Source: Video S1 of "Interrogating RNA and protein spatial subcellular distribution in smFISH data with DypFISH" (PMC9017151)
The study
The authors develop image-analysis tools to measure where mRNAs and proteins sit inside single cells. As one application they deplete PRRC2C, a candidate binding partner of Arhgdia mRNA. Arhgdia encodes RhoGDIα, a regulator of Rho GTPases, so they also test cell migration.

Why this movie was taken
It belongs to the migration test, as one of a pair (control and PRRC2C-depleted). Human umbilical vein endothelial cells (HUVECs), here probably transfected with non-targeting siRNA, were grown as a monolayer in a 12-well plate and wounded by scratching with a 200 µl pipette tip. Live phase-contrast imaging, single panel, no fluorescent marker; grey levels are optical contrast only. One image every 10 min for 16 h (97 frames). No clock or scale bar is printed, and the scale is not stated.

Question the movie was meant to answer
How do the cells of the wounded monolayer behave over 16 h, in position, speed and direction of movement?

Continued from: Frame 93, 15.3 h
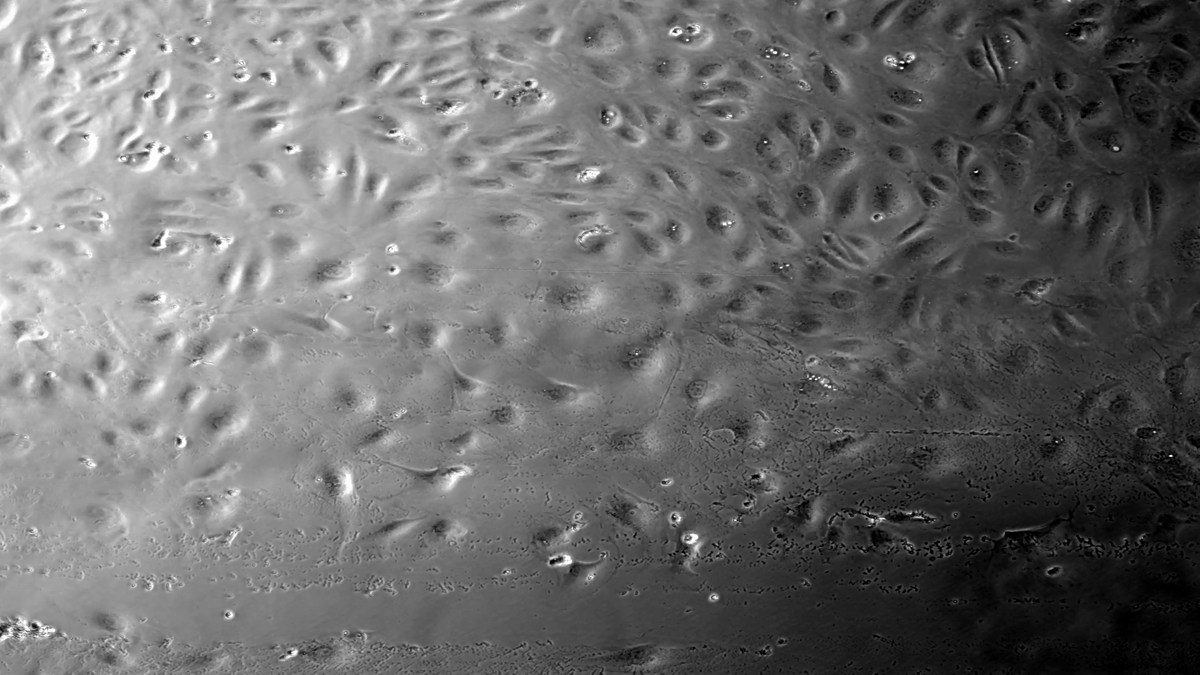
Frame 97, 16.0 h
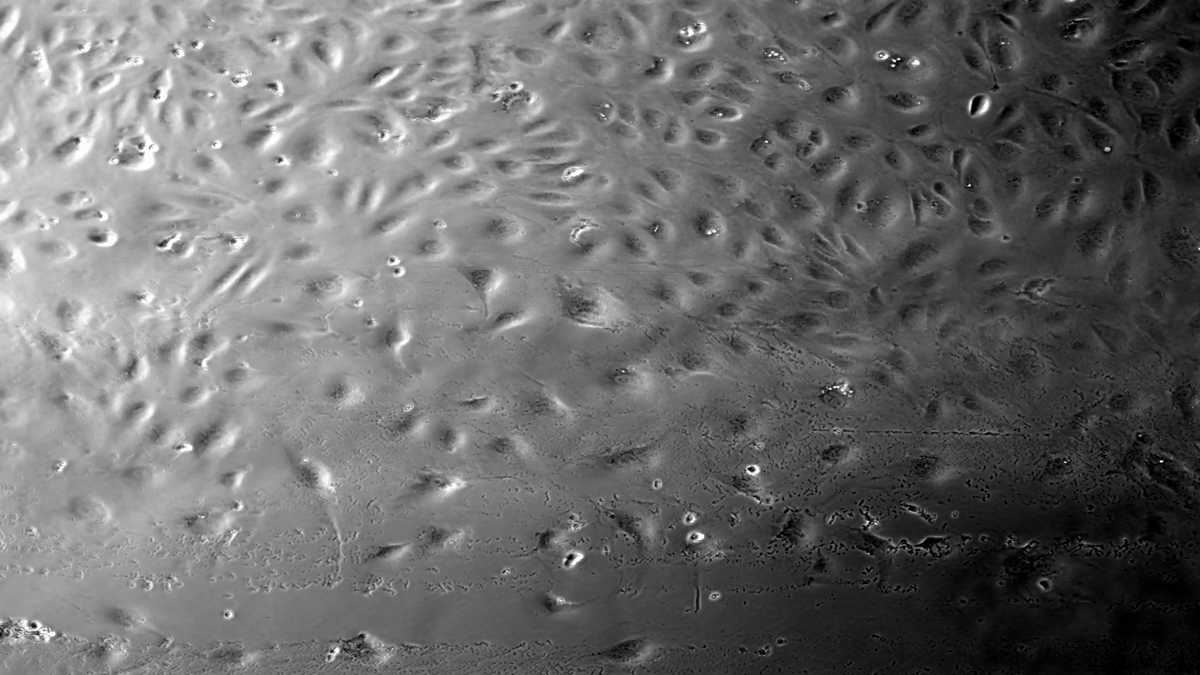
The edge cells narrow the wound through uneven strides but have not closed it by 16 h. A cell that had gathered among the rounded bodies farther from the dense stretch moves out from them by 15.5 h and lies clear of them, deeper in the gap, by 15.7 h. At the other group of rounded bodies, the cell that had pulled in its curved process is drawn out gapward into a thin straight process from 15.7 h, so it is probing more than travelling. At the dense margin, the cell that had turned along the scrape debris now moves past it and spreads in the gap by 16.0 h. In the sparse stretch, a long gapward process persists while its cell body stays back, so protrusion alone still does not guarantee traction. Its neighbour loses one tail by 15.7 h and extends a process from the opposite end, probably a polarity switch. Behind them, a strand joining two cells parts by 15.8 h and one contracts, a sign of tension between them.

In the dense stretch, a cell rounds by 16.0 h, probably entering mitosis. Cells across the gap spread further, supporting closure from both sides. Since the treatment is not certain, this piecemeal steering cannot be attributed to PRRC2C or RhoGDIα.

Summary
Endothelial cells freed on one side spread, grip the bare surface and crawl, probably through Rac-driven protrusion, integrin traction and Rho-dependent rear release; none of these molecules is visible here. Edge cells first recovered from tearing and flattened (0–0.8 h). From 0.8 to 3.2 h rows behind the sparse margin slid along the wound toward the dense stretch as fast as, or faster than, they moved gapward. The front gained ground fastest from 6.7 to 9.7 h, and from about 10 h more edge cells turned gapward, stretched and dropped their tails, though many then turned or reversed. Divisions recurred throughout, briefly halting cells before their daughters respread. Small gains added up: against fixed marks on the bared surface, the front moved about six cell lengths by 16.0 h. It also loosened, from a fairly straight margin into spaced, separately moving cells. Cells from across the gap, probably the opposite margin, came into view from about 12 h. The wound narrowed but did not close.

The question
The movie answers it partly. Position: the front advances throughout and reaches a linear scrape mark, far ahead of it at 0.0 h, by about 9.7 h. Speed: the front is slow in the first 2 h, near its average rate from 2 to 5 h, slow again while edge cells divide (5.2–6.7 h), about one and a half times its average from 6.7 to 9.7 h, then near or slightly below average. Single cells alternate strides with pauses for division or delayed rear release. Direction: the sheet moves gapward overall, but rows behind the sparse margin drift along the wound, toward the dense stretch before about 3 h and mostly away from it from 6.7 to 9.7 h, and individual cells reverse (14.5 h). Without a scale I cannot give speeds in micrometres per hour, and no persistence value was measured. In the paired movie, probably the PRRC2C-depleted well, the front covers about 60% as much of the field and cells also drift sideways. With one unlabelled field each, and perhaps different starting densities, no effect of PRRC2C can be inferred.

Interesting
1. Cells divide repeatedly at and near the edge (2.2, 3.7, 6.5, 8.8, 13.3 h; about twenty divisions in the cells followed), and daughters often flatten within 10–30 min. Rounding fits the known dismantling of focal adhesions at mitotic entry (PMC9106588). Division may help fill the thinning front; in other monolayers, proliferation raises velocity at a given density (PMC5990758). I am confident of many divisions, not of their share in closure. Test: block proliferation, with a nuclear label, and measure closure.

2. Rows behind the sparse margin slide along the wound despite open space nearby, and the slide reverses. Prior alignment or scraped matrix alone would not easily explain a reversal, so shifting pulls from neighbours and edge cells may contribute; HUVEC leader cells are known to form junctions with their followers (PMC4776176). The sliding and reversal are clear; the cause is a guess. Test: track cells on uniformly coated, barrier-made wounds, with VE-cadherin blocked or not.

3. Long processes often fail to bring the cell body forward (11.5–12.2, 16.0 h), and tails break or release late. Weak adhesion at the front or slow rear release could limit speed. I am moderately sure of the mismatch. Test: image paxillin and RhoA activity, then mildly inhibit ROCK.

